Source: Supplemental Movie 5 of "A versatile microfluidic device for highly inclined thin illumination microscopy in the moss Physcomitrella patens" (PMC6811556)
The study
The authors grow moss protonema (filament) cells in shallow PDMS channels, 15 µm deep for these experiments, so that the cells lie against the glass, and test whether liquids can be exchanged during high-resolution imaging near the cell surface.

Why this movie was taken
It tests supply and removal of oryzalin, a drug that acts on microtubules. Cells express GFP-tubulin, shown in grey (microtubules); the line also carries a red histone marker, apparently not shown. Left panel, 'oryzalin': drug supplied at 20 µM. Right panel, 'washout': drug replaced by fresh medium, drawn through by a pump. One panel is black in the first frame and the other in the last, so they seem to play in turn. HILO imaging, single focal plane, every 3 s. The clock is labelled 'sec:min' but probably reads min:sec; the frame count suggests it restarts for washout. Scale bar 5 µm. Whether both panels show the same cell is not stated.

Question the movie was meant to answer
What happens to the microtubules during drug supply and during washout, and do the cell's position and the image quality change under liquid flow?

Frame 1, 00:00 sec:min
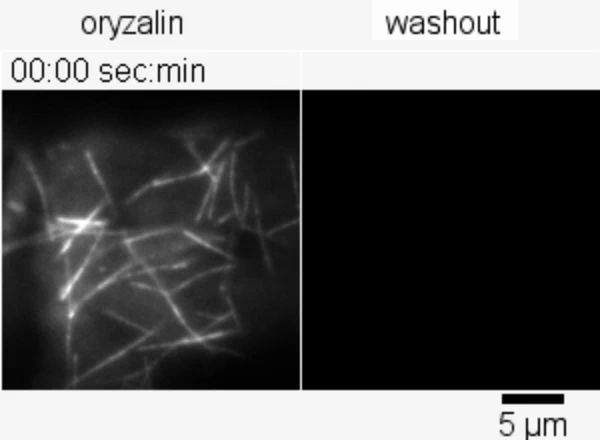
The moss protonema cell is pressed against the glass, so imaging reaches the thin layer of cytoplasm under its plasma membrane, where GFP-tubulin reports both microtubules and unpolymerised tubulin. In plant cells lacking centrosomes, such as these, γ-tubulin complexes scattered through the cytoplasm and along existing microtubules start new polymers. Each polymer then grows and shrinks by dynamic instability, so the network lasts only while free dimers keep being added. Oryzalin is known to bind plant tubulin dimers and block their addition; existing microtubules then shorten without being replaced. Because the binding is reversible, washout should let the cell polymerise again from the tubulin it kept.

At this point the cell still has a well-polymerised network. Long, mostly straight microtubules run in many directions and cross or meet at shallow angles, some spanning 5 µm or more. The brightest segments, including a crossing near one flank, probably hold several overlapping or bundled polymers. The faint haze between them is probably free GFP-tubulin plus out-of-focus signal, and the dark gaps may be chloroplasts pressing against the cortex. Oryzalin has either not reached the cell or has not yet had a visible effect; one frame cannot tell which, nor which ends are growing.

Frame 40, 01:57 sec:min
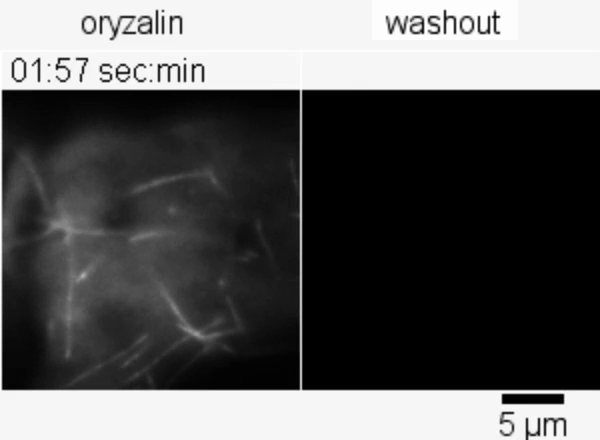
The cell is now losing microtubules faster than it replaces them, as expected once oryzalin takes dimers out of use. The network is still dense at 18 s, thins visibly by about 40 s to 1 min, and keeps only about a third of its coverage by 01:57. Some ends still grow at first. A segment at the lower junction lengthens at about 6.5 µm per minute until 01:18, then collapses at about the same speed and is nearly gone by 01:57. One near the left flank also grows at about 6 µm per minute, pauses near 01:30 and shrinks from about 01:45. Steady growth followed by collapse is dynamic instability and is hard to explain by focus, so enough usable tubulin probably remained until after 01:00.

The long diagonal microtubule loses its upper part while its lower end stays at the junction, so it is probably shortening from an end, though its faint tip may partly leave focus. The haze between polymers dips slightly until 01:30 and is only back near its starting level by 01:57, perhaps because released GFP-tubulin spreads into deeper cytoplasm. The survivors, mostly at junctions and along the flank, may be bundled or less dynamic. They keep their positions, so the cell has not noticeably shifted.

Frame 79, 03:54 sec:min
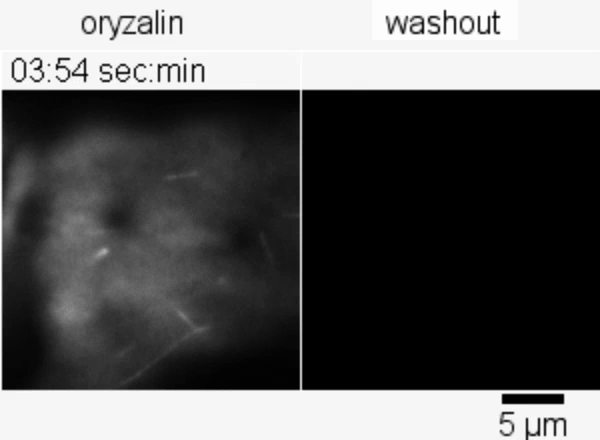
The cell is now losing its last stable microtubules, which recede from exposed ends without regrowing. The isolated upper microtubule loses its bent tip by 02:36 and shortens from both ends, at about 2 µm per minute at one and under 1 at the other, keeping about 2.7 µm by 03:54. The diagonal one recedes about 3 µm toward the lower junction after 02:45, at nearly 3 µm per minute, and the arm below the flank junction shortens at about 4. In untreated moss cells, ends shrink either slowly, near 1.7 µm per minute, or fast, near 8 (PMC5944918). Most of these survivors are therefore close to an ordinary slow end, and oryzalin need not slow the loss. Where both ends are slow, a stabilised or drug-slowed plus end remains possible.

Junctions protect little: the flank junction breaks up just after 01:57 and its long arm is nearly gone by 02:54, while the lower junction persists, thinned. The haze brightens by about a quarter, consistent with a retained dimer pool, though a slight focus change could add to it. One short bright rod shows near the left side only at 03:51 and 03:54, probably a drifting fragment. The dark, probably organelle-filled gaps hold position, so the cell remains in place.

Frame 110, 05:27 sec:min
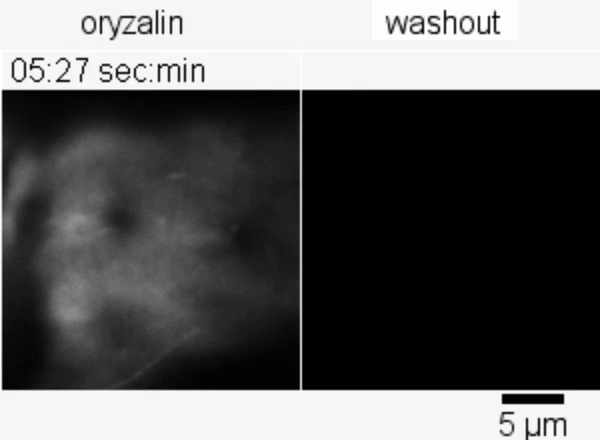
The cell has now lost nearly all its visible cortical microtubules, and the last polymers end at different times. The isolated upper microtubule shortens to little more than 1 µm, mostly from one end and mostly before 04:57, then barely changes. The one beside the right-hand dark gap recedes from its upper end at about 1 µm per minute while it fades. The long arm from the lower junction keeps most of its length, though fainter, so survival varies between polymers.

At that junction, the remaining diagonal piece loses its upper end slowly, while an extension shows beyond the crossing by 04:21, reaches about 1.5 µm, and is gone by 05:12. This may be treadmilling with residual growth or a loosened fragment sliding. A faint arm was visible along the same path about a minute earlier, so a dim polymer returning to focus is also possible, and residual growth is not established.

The rod seen at 03:54 is gone by 03:57, and other short rods and spots come and go near the middle, probably fragments or brief polymers passing through focus. The persistent haze suggests the cell retains tubulin, and its fixed dark gaps show no visible displacement.

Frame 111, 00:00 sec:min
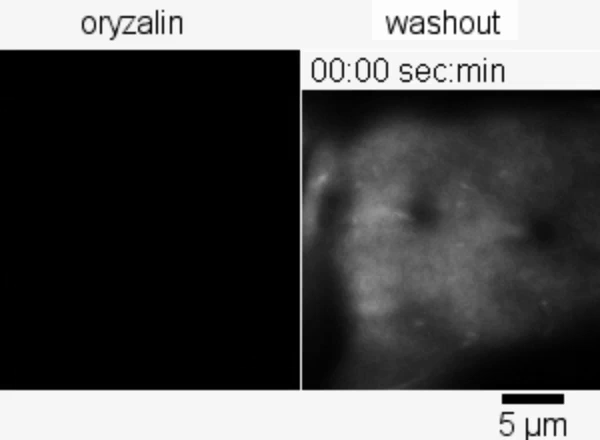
The cell enters the washout sequence with almost no microtubule network, but apparently with its tubulin retained, since the GFP-tubulin haze is at least as strong as at the end of oryzalin. The outline and the two dark gaps match to within about half a micrometre, so this is very probably the same cell, barely displaced. The restarted clock hides how long the interval was.

The isolated upper microtubule is no longer recognisable, and the long lower arm is gone or reduced to a faint trace at the cell's lower edge. Small spots and short rods are instead scattered through the cortex, with brighter streaks beside the left-hand gap and in the strip along the left flank. They could be drug-resistant remnants, or new polymers beginning at nucleation sites as oryzalin leaves. Slightly sharper focus could also reveal spots already present. One frame cannot separate these, and sustained elongation would be needed to show recovery.

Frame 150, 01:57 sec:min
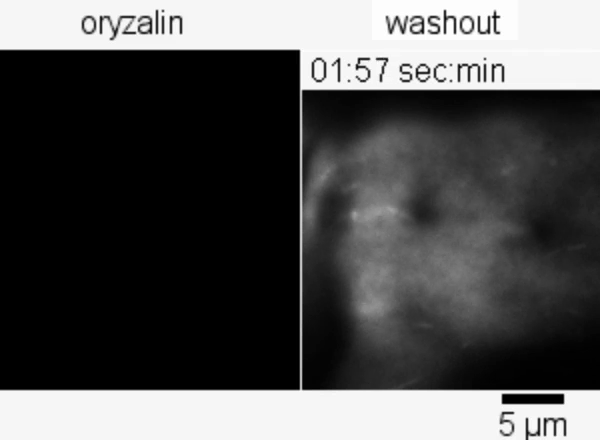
The cell has not yet rebuilt a network, although fresh medium is being supplied. Its GFP-tubulin haze stays about as strong, so most tubulin is probably still unpolymerised. Such a lag is plausible: oryzalin must leave the channel, cross the wall and membrane, and release dimers until enough are free to sustain growth. In the study's separate dye test, dye around the cells cleared only about 1 min into the washout recording, so delivery could explain part of it. PDMS can also absorb lipophilic drugs and return them slowly.

Polymerisation is starting weakly and locally. A spot below the right-hand gap lengthens steadily from under 0.5 to about 1.5 µm, the clearest sign of net growth. The rod near the lower edge stays close to 1 µm long while both its ends creep the same way by about 0.5–0.8 µm, as treadmilling would do, though transport is possible. The streak beside the left-hand gap sharpens after 01:36 and reaches about 4 µm, with a bright spot at its far end by 01:57; growth or movement into focus could explain that. Spots between the gaps at 00:18–00:39 are gone by 01:00, so many structures remain transient, while one short rod at upper right persists.

The gaps hold position, so the flow has not visibly displaced the cell.

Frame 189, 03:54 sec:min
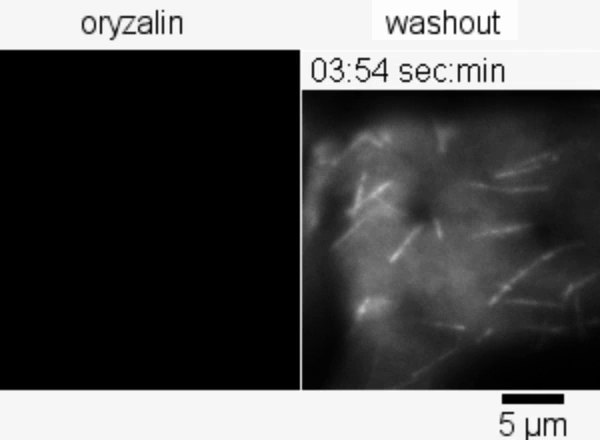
The cell is now rebuilding its microtubule network, so enough tubulin has been freed from oryzalin to sustain growth. After the slow start, spots near the right-hand gap at 02:18–02:36 elongate steadily. One goes from about 1.7 to 4.7 µm by 03:15, and another levels off near 4.5 µm. A later one below the left-hand gap grows from about 1 to 3.5 µm in 39 s, mostly at one end. The growing ends advance at about 4–5 µm per minute, somewhat below the 7.4 reported for Arabidopsis plus ends (PMC5443160), perhaps because some tubulin is still drug-bound. Such sustained lengthening is hard to explain by drift into focus.

New microtubules arise at scattered sites, as dispersed nucleation predicts, although some rods present at 01:57 also lengthen and may be seeds. The streak beside the left-hand gap dims slightly, then sharpens after about 03:00 into an arched path that meets a steep rod grown from the spot at its far end. The haze begins to weaken only by 03:54, consistent with dimers entering polymers, though bleaching may contribute. The gaps stay in place and individual polymers remain sharp during washout.

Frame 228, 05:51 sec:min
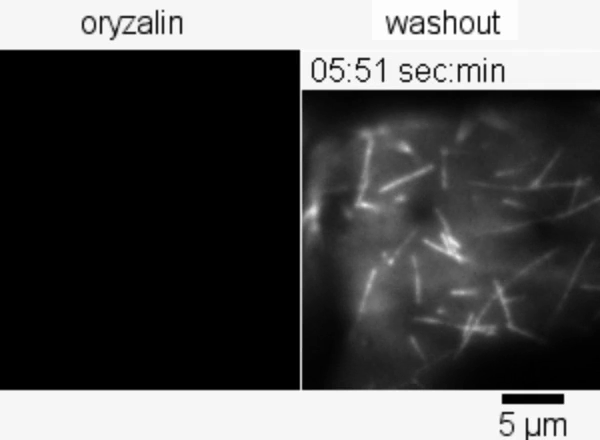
The cell's regrowth continues at a fairly steady pace as polymers add to one another, and microtubule coverage roughly doubles across the cortex while the GFP-tubulin haze fades further, consistent with dimers moving into polymer. A rod above the left-hand gap shows this most clearly: one end stays fixed while the other advances, taking it from about 2 to 4.7 µm between 05:12 and 05:51. That is about 4 µm per minute, close to the earlier rate, suggesting a held minus end and a growing plus end.

New polymers also appear on older ones. A rod below that gap gains a shallow branch by 05:12 and a bright cluster by 05:51, probably branching nucleation by γ-tubulin complexes, although neighbours growing into the site would look similar.

Loss has returned too. The bundle that reached about 7 µm near the left side opens into a fork by 05:30, leaving separate, thinner pieces by 05:51. The cell has regained turnover, but its polymers remain mostly shorter than before oryzalin. The gaps hold position, and individual polymers stay sharp.

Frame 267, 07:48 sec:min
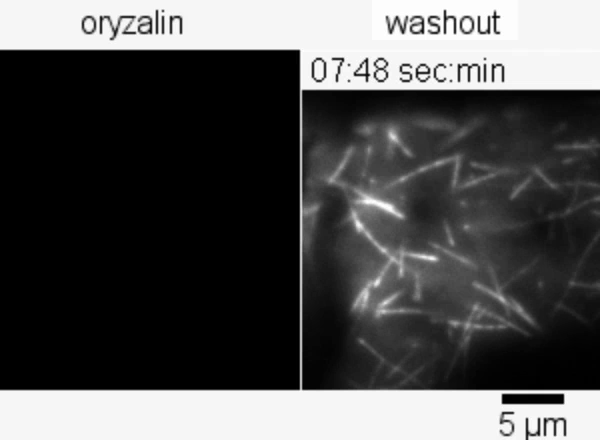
The cell has regained clear dynamic instability: individual polymers now grow, collapse and regrow. The rod above the left-hand gap keeps one end fixed while its advancing end drops back by 06:30, cutting it from almost 6 to about 2.3 µm. That is about 11 µm per minute, at the upper end of the fast-shrinking ends reported in untreated moss cells (about 8 ± 3; PMC5944918), so this was probably a plus-end catastrophe. After a pause, a polymer in the same place regrows at about 4–5 µm per minute to about 6 µm by 07:48, probably a rescue, though new growth along the same path is possible.

Other polymers assemble and overlap too. A rod low on the left grows from about 1.5 to 5 µm between 06:30 and 07:09, at 6–7 µm per minute, and bright bundles form along the left flank. Several now meet end to end, perhaps held by crosslinkers or motors. Meanwhile the cluster below the left-hand gap thins to a single faint piece. Across the cortex, coverage dips near 06:30–06:50 as losses briefly outpace growth, then climbs by 07:48 to about the level before oryzalin.

The gaps stay put.

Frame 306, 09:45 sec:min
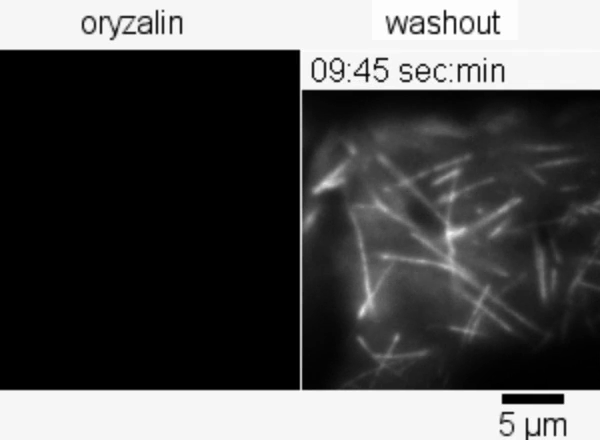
The cell is now joining its regrown microtubules into a connected network of longer polymers, with little change in total coverage. A microtubule descending beside the left-hand gap grows from about 2.6 to over 5 µm between 07:48 and 08:15, at about 5 µm per minute. By 08:48 it forms one continuous path with a polymer below, at a junction where the bundle beside that gap and a rod from the left also arrive. That crossing persists through 09:45, and a second, brighter contact forms about 2 µm above it by about 09:33. Such contacts are probably held by crosslinkers or motors; chance crossings alone seem less likely.

Turnover continues: a rod at lower left collapses at 8–9 µm per minute just after 07:48, and the curved path above it is gone by 08:48, while a new long arm reaches the remaining bright focus there. From about 09:00 a polymer grows out from the junction along the left-hand gap. Its inner end stays put while its tip advances steadily at 8–9 µm per minute to span about 7 µm by 09:45. This is near the 7.4 ± 1.4 reported for Arabidopsis plus ends (PMC5443160), so growth at one end can explain it.

The gap narrows as this polymer passes its edge but does not obviously shift, so its organelle may be changing shape or depth while the cell stays put.

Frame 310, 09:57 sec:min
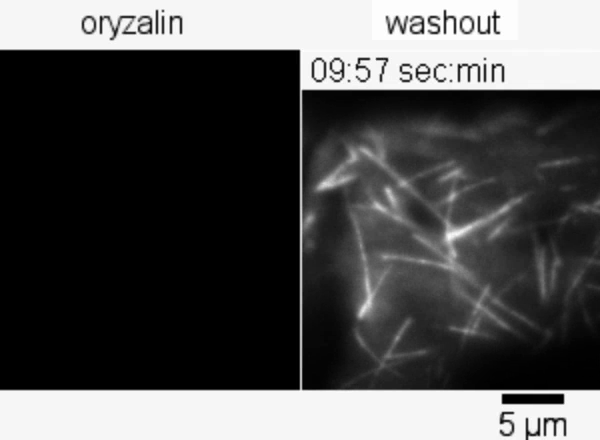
The cell keeps extending and bundling its microtubules at the end of this 12 s stretch, so oryzalin's block on polymerisation is clearly reversible. The polymer along the left-hand gap advances about 1.7 µm at its outer end, reaching the flank bundle, while its inner end stays at the junction. An arm of the lower-left cross lengthens by about 1.4 µm. These imply roughly 7–9 µm per minute, faster than the 4–5 early in regrowth, perhaps because more drug has cleared, although few polymers were followed and sliding or focus could contribute.

At the bright junction, the kinked base of the right-hand arm straightens and the brightest stretch lengthens along it, suggesting that polymers are zipping into a bundle, probably through crosslinkers. A new rod, about 1.7 µm long, emerges beside the gap from 09:48, while short rods at upper right disappear, so turnover continues.

The gaps and main junctions hold position and polymers remain sharp, so flow has not visibly disturbed the cell. Its network is again about as dense as before treatment, though arranged differently.

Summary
The moss cell's cortical network lasts only while tubulin dimers join polymers as fast as others leave. At oryzalin 00:00 the cell has many long microtubules. The network thins by about 01:00, although some ends still grow until about 01:20; it is sparse by 01:57 and nearly gone by 05:27, as expected of a drug known to bind dimers. The GFP-tubulin haze dips slightly at first, then rises by about a third, mostly after 01:57, consistent with released dimers staying in the cell, though a focus change may add to it.

Washout begins, after an unknown interval, with spots and short rods. The cell lags for about 2 min, probably while drug clears, with only slow local growth. Polymers then elongate from scattered sites at about 4–5 µm per minute from about 02:20. Microtubule coverage rises as the haze weakens, consistent with dimers re-entering polymer, though bleaching may contribute. Rapid collapse and probable rescue show that dynamic instability has returned by 07:48, when coverage is back near its original level. Some ends advance at 7–9 µm per minute by 09:57, and polymers meet at bright junctions, in a network about as dense as the original but newly arranged.

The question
The movie clearly shows microtubule loss during oryzalin (00:00 against 05:27) and recovery during washout (01:57 against 07:48 and 09:57). There is no mock exchange, so attributing the loss to the drug also relies on its known action; an untreated cell in a 15 µm channel, in the study's other movie, keeps its network over 5 min of imaging.

It answers the position and image-quality question partly. The cell sits only about half a micrometre from its former position after the unrecorded interval, moves little during each sequence, and its polymers are sharp at 07:48 and 09:57, so flow caused no obvious displacement or lasting blur. Slight focus changes cannot be excluded while the cell has few polymers. This is one field, very probably one cell, with flow rate and drug arrival unmarked.

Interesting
1. Early in oryzalin, polymers still grew and collapsed at about 6–7 µm per minute, but the last survivors receded at about 1–4. Untreated moss cells also have slow-shrinking ends, near 1.7 µm per minute (PMC5944918), so the survivors may simply expose slow ends, or be stabilised, or the drug may slow their plus ends. The rates are fairly certain, the cause is not. Kymographs with a plus-end marker across oryzalin doses would test this.

2. Regrowth began at scattered sites after a lag, sometimes apparently from existing rods. The cell may use both new nucleation and drug-resistant seeds. Dispersed regrowth is fairly certain, its origin is not. Imaging labelled γ-tubulin with microtubules through the unrecorded interval, and reducing γ-tubulin, would separate these.

3. Regrown polymers converged on bright junctions, notably beside the left-hand gap at 09:57. Crosslinkers or motors may gather them, or the gap's organelle may guide them. The junctions are clear, the mechanism is a guess. Tracking crosslinker and motor mutants, with chloroplast autofluorescence to identify the gap, would test it.

